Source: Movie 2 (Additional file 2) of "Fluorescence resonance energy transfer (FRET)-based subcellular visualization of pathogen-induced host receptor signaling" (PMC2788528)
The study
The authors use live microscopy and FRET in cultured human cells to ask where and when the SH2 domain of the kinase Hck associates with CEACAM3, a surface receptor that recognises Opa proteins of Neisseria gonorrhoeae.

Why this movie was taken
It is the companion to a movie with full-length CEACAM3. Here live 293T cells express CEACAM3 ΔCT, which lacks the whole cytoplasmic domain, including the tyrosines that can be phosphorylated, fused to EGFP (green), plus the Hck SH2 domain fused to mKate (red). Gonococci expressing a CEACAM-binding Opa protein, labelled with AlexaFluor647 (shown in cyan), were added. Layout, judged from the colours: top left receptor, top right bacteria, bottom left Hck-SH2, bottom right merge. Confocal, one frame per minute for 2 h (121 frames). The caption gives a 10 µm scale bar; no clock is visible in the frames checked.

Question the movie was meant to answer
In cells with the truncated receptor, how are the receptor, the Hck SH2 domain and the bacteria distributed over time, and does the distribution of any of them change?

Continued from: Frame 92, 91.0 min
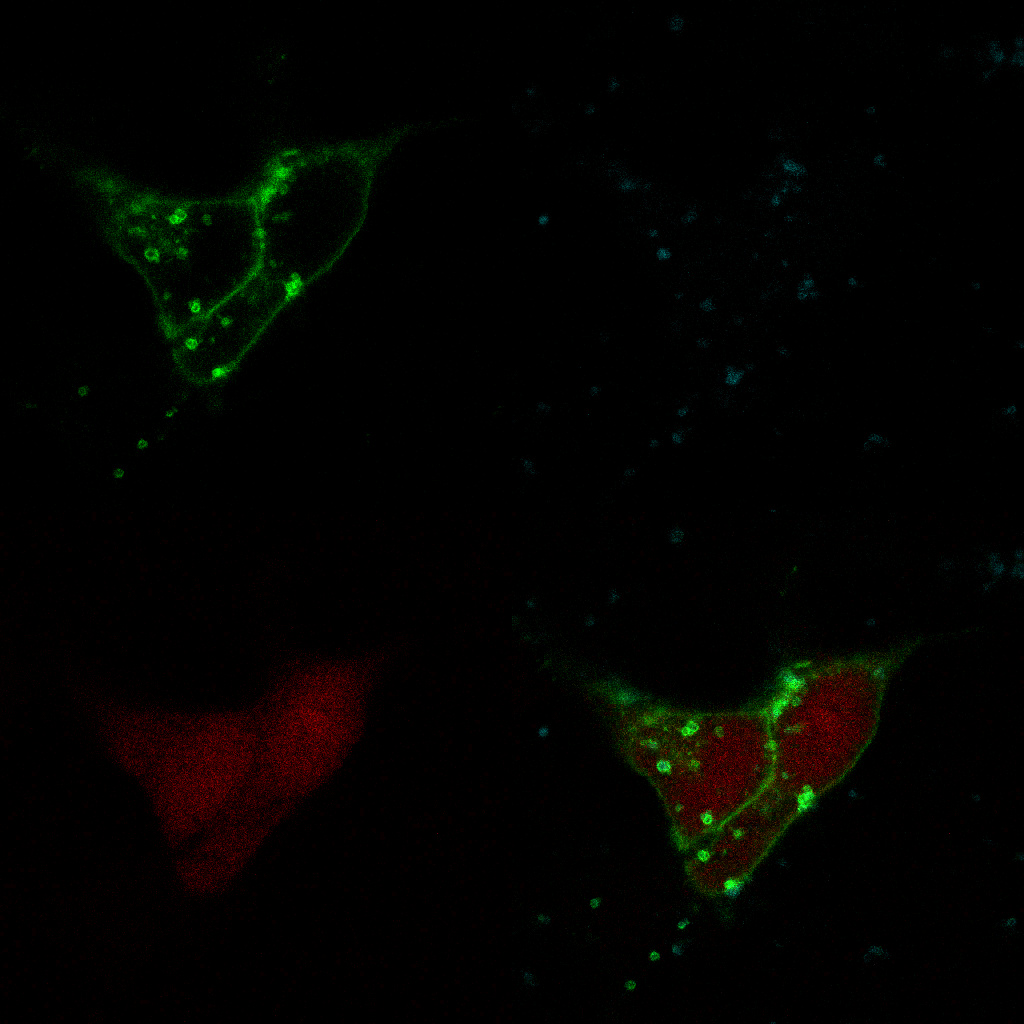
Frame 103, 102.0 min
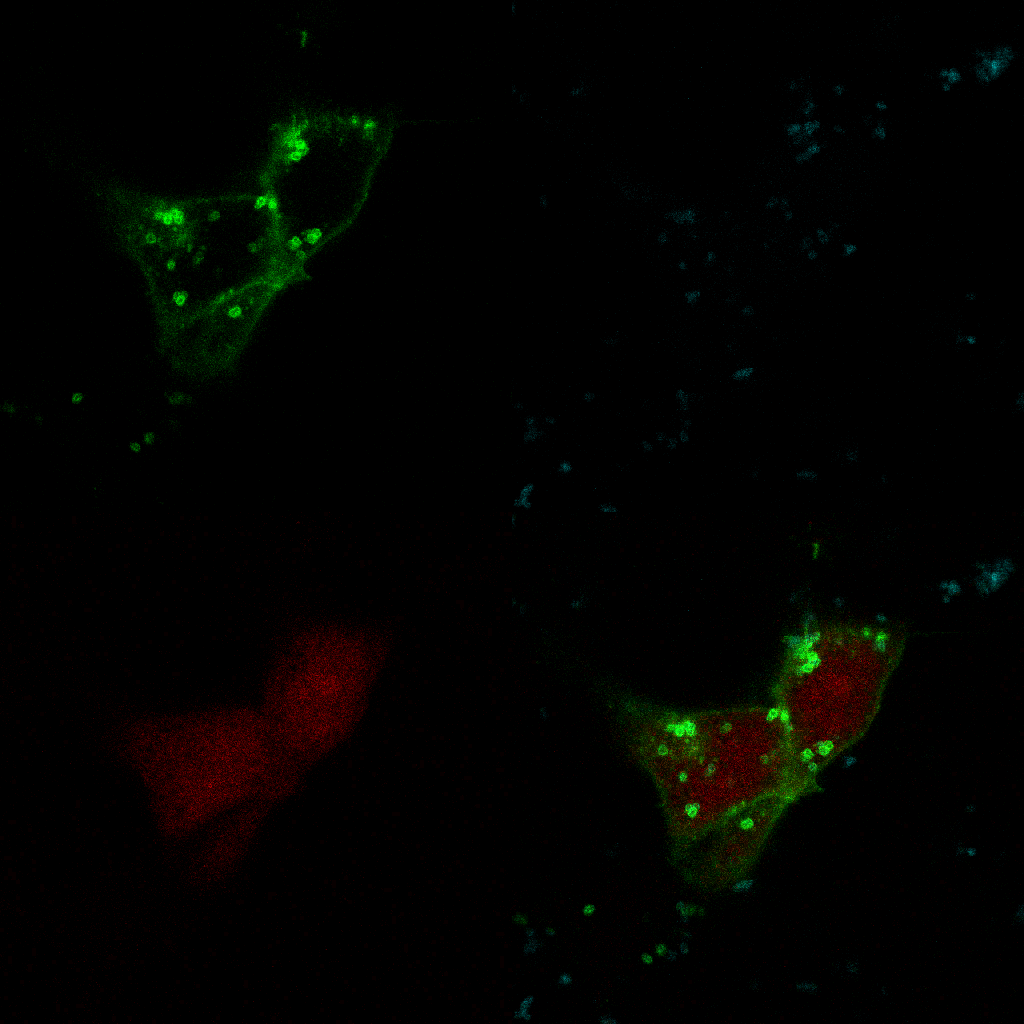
The right cell draws its bulk away from its lower lobe, leaving the two joined by a thin neck beside the left cell. The main body rounds up from about 95 min, while the lobe's sharp CEACAM3 ΔCT outline becomes a haze and its Hck-SH2 signal dims. This fits cytoplasm moving out of a flattening lobe, though the lobe leaving the focal plane could contribute. The left cell bulges toward the neck, where receptor-bearing membrane thickens and a small spike appears on the outer margin by 98 min, probably folds from the contraction.

The outer-side receptor cluster resolves into separate rings, several inside the outline by 100 min. That suggests individual gonococci are being enclosed, but deep pockets remain possible. Rings near the left cell's free end gather into a tight group by 98 min, and new ones form near bacteria at the right cell's upper tip by 98–100 min. The tail-less receptor thus keeps clustering late in infection, while Hck-SH2 still forms no matching rings.

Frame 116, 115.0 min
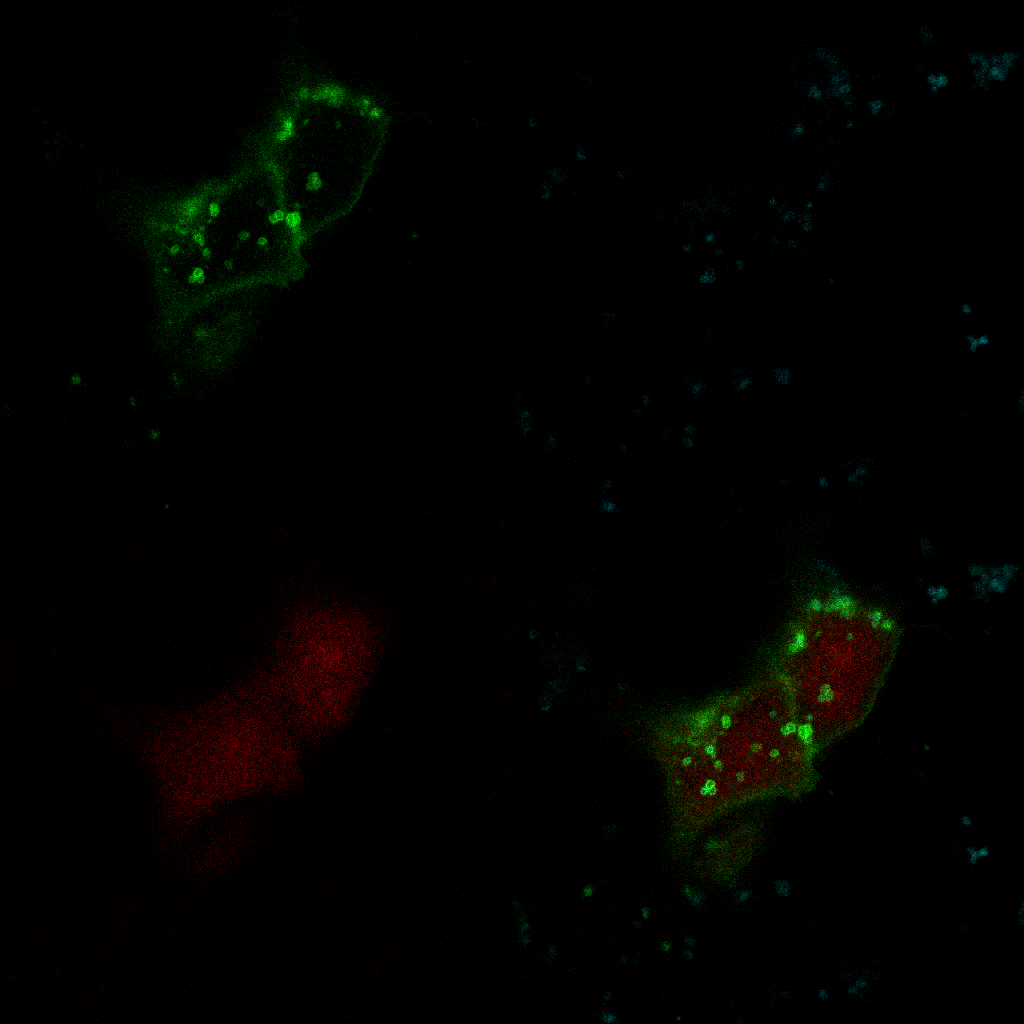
The right cell carries ringed gonococci deeper inside: a small group near its outer margin at 102 min moves inward over about ten minutes and is well clear of the membrane by 115 min, with faint bacterial signal still at it. This favours vacuoles over edge-bound pockets, though a deep fold or bacteria above or below the cell remain possible. In the left cell, rings keep rearranging, and one near the lower side now resolves as a tight trio matching bacterial signal. CEACAM3 ΔCT also spreads from the notch clump into clusters along the upper margin, where bacteria gather. Hck-SH2 still forms no matching rings.

The neck to the lower lobe disappears from the plane by about 111 min, as the left cell's Hck-SH2-filled cytoplasm expands into that corner. The lobe stays dim and hazy, so it may be severed, or joined out of focus. Meanwhile the left cell's free end draws in and its upper side rises against its neighbour, suggesting the pair is compacting, probably by cortical contraction and stronger cell-cell contact.

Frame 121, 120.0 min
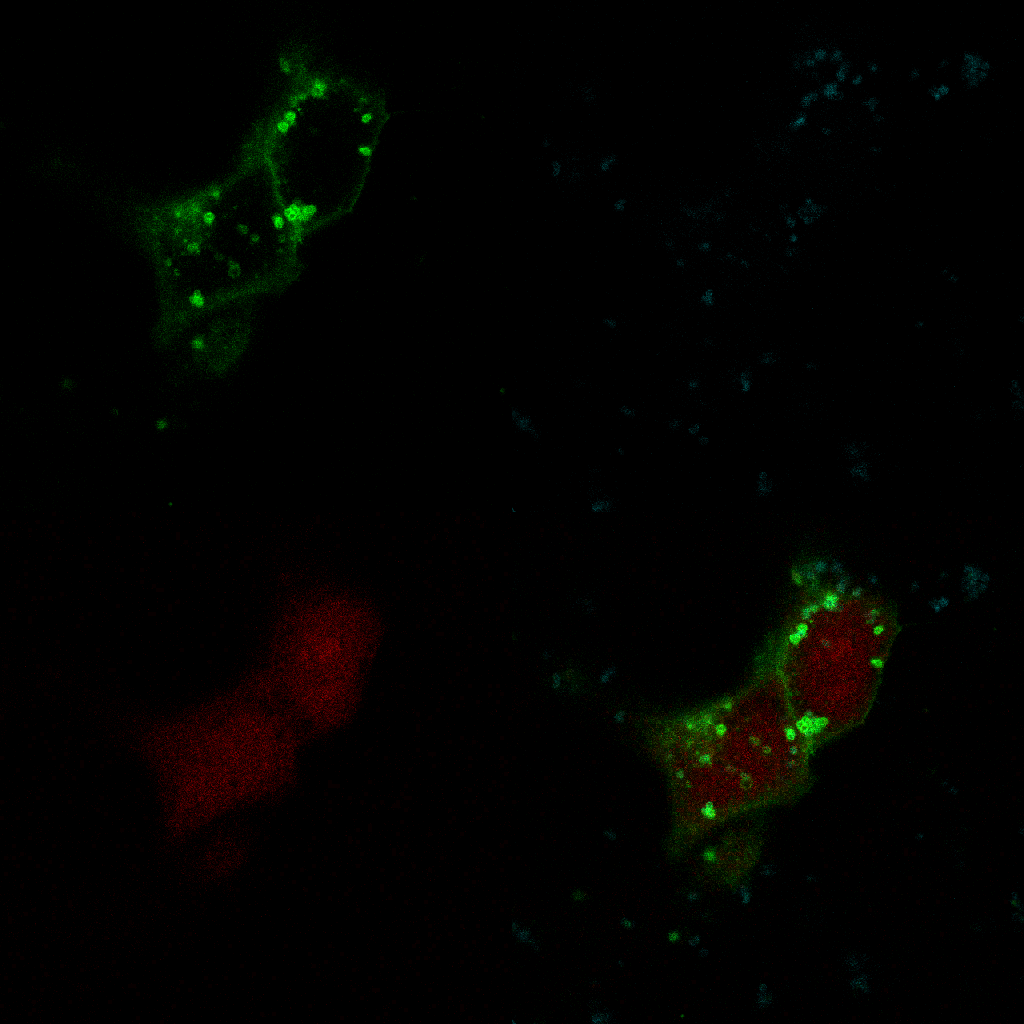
Gonococci in receptor-rich compartments keep moving as the recording ends. The right cell's inner ringed group stays well inside until 116 min. By 117 min it is gone, and extra rings join the cluster where the shared border meets the lower margin. It was probably transported there as a vacuole, unless it left the plane as others entered it. In the left cell, the trio compacts and, from 117 min, travels steadily toward the lower border. Another CEACAM3 ΔCT ring comes from the right cell's upper tip down its outer side by 118 min, probably with cortical membrane or just beneath it.

At the upper margin, receptor-bearing membrane extends among the gathering bacteria by 118–120 min, consistent with ruffles or thin protrusions. The lobe stays dim in Hck-SH2. A receptor spot in it, nearly lost from the plane at 115 min, is bright again from 116 min, which suggests that the lobe's contents drift through the focal plane.

Throughout the two hours, bacteria redistribute the truncated receptor while Hck-SH2 remains diffuse. At ringed bacteria well inside the cells, Hck-SH2 is typically about 20% dimmer than in the surrounding cytoplasm, as expected where bacteria exclude cytosol. In the companion movie with the full-length receptor, Hck-SH2 flares several-fold at many bacteria, usually for a few minutes. Tail-independent clustering is clear and uptake likely, but SH2 binding that is weak or shorter than the one-minute interval could escape detection.

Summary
CEACAM3's extracellular domain binds gonococcal Opa proteins; the missing tail would normally supply phosphotyrosine docking sites for SH2 domains. At 0 min, CEACAM3 ΔCT outlines two adjoining 293T cells, with some receptor in internal puncta and a small ring near the first touching bacteria. By 15 min, receptor gathers at bacteria along the lower margin, and by 30–44 min around much of the pair, often as rings. Multivalent Opa binding probably traps diffusing receptor, with close membrane wrapping adding to the signal. From about 30 min one ringed group leaves the left cell's lower margin and by 45–48 min lies two to three ring widths inside; other ringed groups move within the cells until the end. Uptake into vacuoles is therefore likely but unproven, and notable because efficient CEACAM3 phagocytosis depends on the tail [PMC3308951]. New contacts keep forming, including at the upper notch from about 60 min. Meanwhile the cells spread, retract and compact; the right cell's lower lobe thins at its neck by 102 min and looks separate by 111 min. Hck-SH2 stays diffuse throughout.

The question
The receptor and bacteria redistribute together, whereas Hck-SH2 shows no matching change. CEACAM3 ΔCT goes from a mostly continuous membrane outline (0 min) to bacteria-associated clusters and rings (44, 72, 102 and 120 min). Gonococci go from scattered groups to contacts around and apparently inside the cells. Hck-SH2 fills the cells at every stage; at bacteria ringed by receptor inside the cells it is about 20% below the surrounding cytoplasm, consistent with bacteria excluding cytosol. None of about 630 ring measurements there exceeds 1.5 times its surroundings, and only one of 573 near the margins does, barely. In the companion movie with full-length CEACAM3, the same measurement finds 40% of interior bacteria above 1.5-fold, some reaching eightfold, mostly in flares of a few minutes. The pair of movies thus ties visible Hck-SH2 recruitment to the tail, in one field of cells each. Weak or sub-minute binding could still be missed, the Hck-SH2 signal fades by about 40% over the recording, and single-plane imaging leaves uptake unresolved.

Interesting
1. Receptor-ringed bacteria lie away from the cell bodies (44, 72, 102 min), some in line with the retreating lobe. Cells may leave receptor-bearing membrane on bacteria, or thin fibres may connect them. Moderately sure of the rings, unsure of the origin. A membrane dye with z-stacks or electron microscopy would distinguish these.

2. Ringed groups travel within the cells without the receptor's tail: one moves in from the left cell's margin at 30–48 min, one leaves the right cell's interior by 117 min, and a trio in the left cell compacts and moves toward the lower border. This suggests vacuole entry and transport by a route other than tail signalling. Fairly confident of movement, less of enclosure, since rings over the right cell's nucleus show that some lie above or below the plane's main contents. Outside-only antibody staining, Rab or LAMP1 markers and nocodazole would test it.

3. The receptor outline of both cells falls to about half its starting brightness by the end, while total receptor signal in the field drops by less than a tenth and rings stay bright. Bacteria may deplete surface receptor by gathering it into rings. Moderate to low confidence, because focus, rounding and a hazier edge also lower the outline. Volumetric quantification against uninfected and Opa-negative controls, with surface receptor staining, would test it.

